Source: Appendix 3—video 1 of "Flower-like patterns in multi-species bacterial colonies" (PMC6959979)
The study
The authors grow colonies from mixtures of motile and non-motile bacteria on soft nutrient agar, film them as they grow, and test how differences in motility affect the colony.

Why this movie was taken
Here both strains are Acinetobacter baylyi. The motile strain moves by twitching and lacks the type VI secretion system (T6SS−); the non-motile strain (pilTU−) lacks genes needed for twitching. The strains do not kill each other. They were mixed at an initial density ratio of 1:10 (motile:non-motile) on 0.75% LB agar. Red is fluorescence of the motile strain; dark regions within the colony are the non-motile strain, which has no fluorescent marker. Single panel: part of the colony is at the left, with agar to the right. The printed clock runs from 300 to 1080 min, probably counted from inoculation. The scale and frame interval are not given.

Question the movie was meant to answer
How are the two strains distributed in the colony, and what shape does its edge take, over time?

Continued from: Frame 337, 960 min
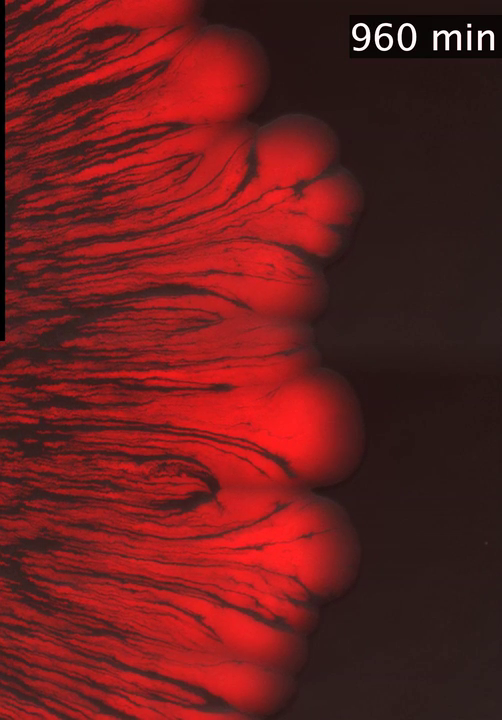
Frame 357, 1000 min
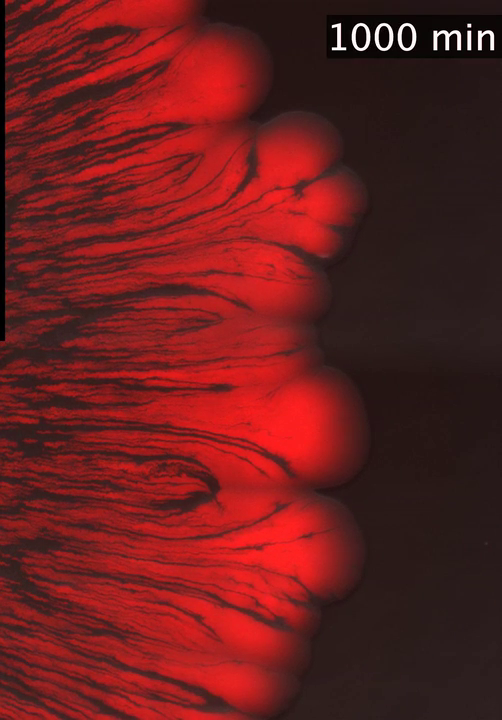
The colony is still extending by a thin band at its rim, widest at the narrow lobe's tip, nearly as wide at the lower broad lobe and thinner at the upper broad lobe and the recessed lobes. The dent in the upper broad lobe's tip deepens a little more, so that tip goes on dividing. The edge now creeps while the interior stays fixed, so active twitching and growth are probably confined to cells near fresh agar. Nutrient depletion or drying of the agar could be holding them to this slow pace, although the movie cannot tell these apart.

Between the narrow and lower broad lobes, the cleft's inner end moves out about as far as the tips as motile-rich flanks join, while the narrow lobe's dark strands and the older wedge and spur stay in place. This further supports burial of those pilTU− cells. The fixed strands now serve as a record of earlier flow. Although non-motile cells began in tenfold excess, motile fluorescence dominates most lobe tips, so the motile strain probably claims most of the new territory without killing its partner.

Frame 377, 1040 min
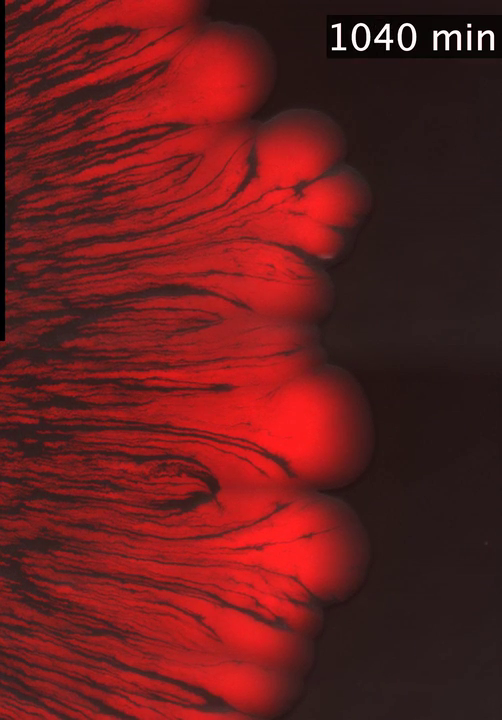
The colony is still creeping onto fresh agar by a thin band, with the narrow and lower broad lobes gaining slightly more than the recessed small lobes. The scalloped outline set up earlier is carried outward, a little more strongly marked, and no further lobe appears.

The dim rim stays about as wide as before while bright motile fluorescence advances behind it. This favours the idea that much of the rim is a thin layer of motile cells: as the edge moves on, growth and arriving twitching cells probably thicken the layer behind it. A few unlabelled pilTU− cells could still be present.

Behind that zone, the old wedge and spur, the narrow lobe's dark strands and the thick part of the thin strand in the lower broad lobe hold their places. The cleft's inner end moves outward about as far as the lobe tips, so burial of the pilTU− cells beside it continues, by motile-rich flanks joining beyond them.

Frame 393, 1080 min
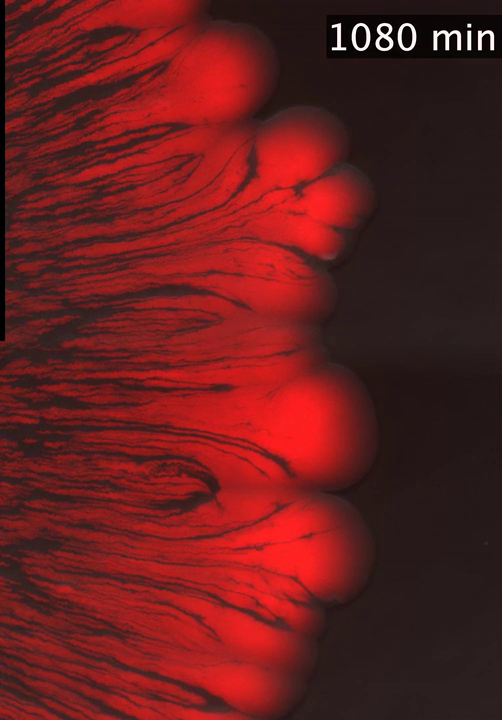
The colony is still gaining ground at its rim, but very slowly: its edge now moves at less than a tenth of its speed at the start of the movie. The narrow and lower broad lobes gain slightly more than the smaller lobes, and the notch on the lower broad lobe's outer flank, where dark strands reach the edge, lags slightly. The pilTU− cells there may still exert slight local drag, but neighbouring lobes crowding the notch could do the same.

The wedge, spur and inner strands stay fixed as the motile-rich tips move on. The cleft beside the narrow lobe closes about twice as fast as the tips advance, as its two flanks meet farther and farther out. Most visible pilTU− cells thus remain as dark strands in the older colony, while motile fluorescence fills most lobe tips. Across the movie, twitching cells probably carried non-motile partners outward at first, then outgrew and enclosed many of them as early speed differences set the scalloped edge. Later, the upper broad lobe's tip also divided beside a dark patch. Motility differences can account for this sorting without killing, although composition alone did not predict each lobe's speed.

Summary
Twitching cells probably drive this colony's spread by pulling with type IV pili, whose retraction in Acinetobacter baylyi uses both PilT and PilU (PMC5542475). The pilTU− partner moves only by growth or by being carried or pushed. At 300 min, motile streaks and dark stretches already run outward behind a nearly smooth edge. Until about 400 min much of the visible colony flows outward, fluorescent and dark features moving equally, nearly as fast as the front near the rim and more slowly farther back; this supports pilTU− hitchhiking. Meanwhile lobes outrun notches. From 480 to about 680 min lobes also spread sideways, sealing a deep notch and burying its dark wedge. Later, the interior stays fixed while lobe tips add mainly fluorescent territory: dark strands cover roughly 40% of the ground held at 300 min but only about 15% of that added from 400 to 580 min. The advance slows throughout, most steeply before 480 min. Tips gain about 0.3 times as much ground from 480 to 680 min as from 300 to 480 min, then need twice as long to gain a similar distance. Neither individual cells nor pilus activity is visible, so the mechanism is inferred.

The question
The movie answers both parts clearly in outline. The strains form alternating radial streaks (300, 480 min), then fluorescent lobes with dark strands mostly confined behind them (680–1080 min). The edge changes from a shallow arc (300 min) to distinct lobes (480 min), then rounded scallops separated by clefts (680–1080 min), with small further divisions late. Why this happens is answered only partly. Lobe tips are on average richer in motile fluorescence than notches, and slow edges leave more dark strands behind. However, the deepest notch has motile streaks at its base, the fast upper broad lobe has a dim tip, and rim fluorescence does not predict local speed. Unlabelled cells mixed into fluorescent areas or the dim rim cannot be counted, and this movie has no single-strain control. Brightening partly reflects display or exposure, so it does not measure abundance.

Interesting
1. The upper broad lobe divides into at least three bumps between 480 and 1080 min, with dark strands or patches behind the clefts; its tip starts to dent at about 700 min. This revises the 680-min doubt: small pilTU− patches may split lobes, though slowly. Moderately sure; place labelled pilTU− patches at a motile front, with labelled motile patches as controls.

2. The front slows strongly, new area per 20 min falling about fifteenfold, while lobe centres become bright and dim rims persist. Spread may shift from twitching-driven to growth-limited as agar dries or nutrients fall. The slowing is certain, its cause is not; vary humidity and nutrients while tracking single cells and colony height.

3. The gap between the narrow and lower broad lobes zips shut from its base outward, from about 600 min to the end (the kymograph's fixed line shows it closing there at about 850 min), and leaves a dim seam. The meeting flanks may leave a thin cell layer, or the seam may hold pilTU− cells. Seam clear, composition uncertain; label both strains and image the seam by confocal microscopy.

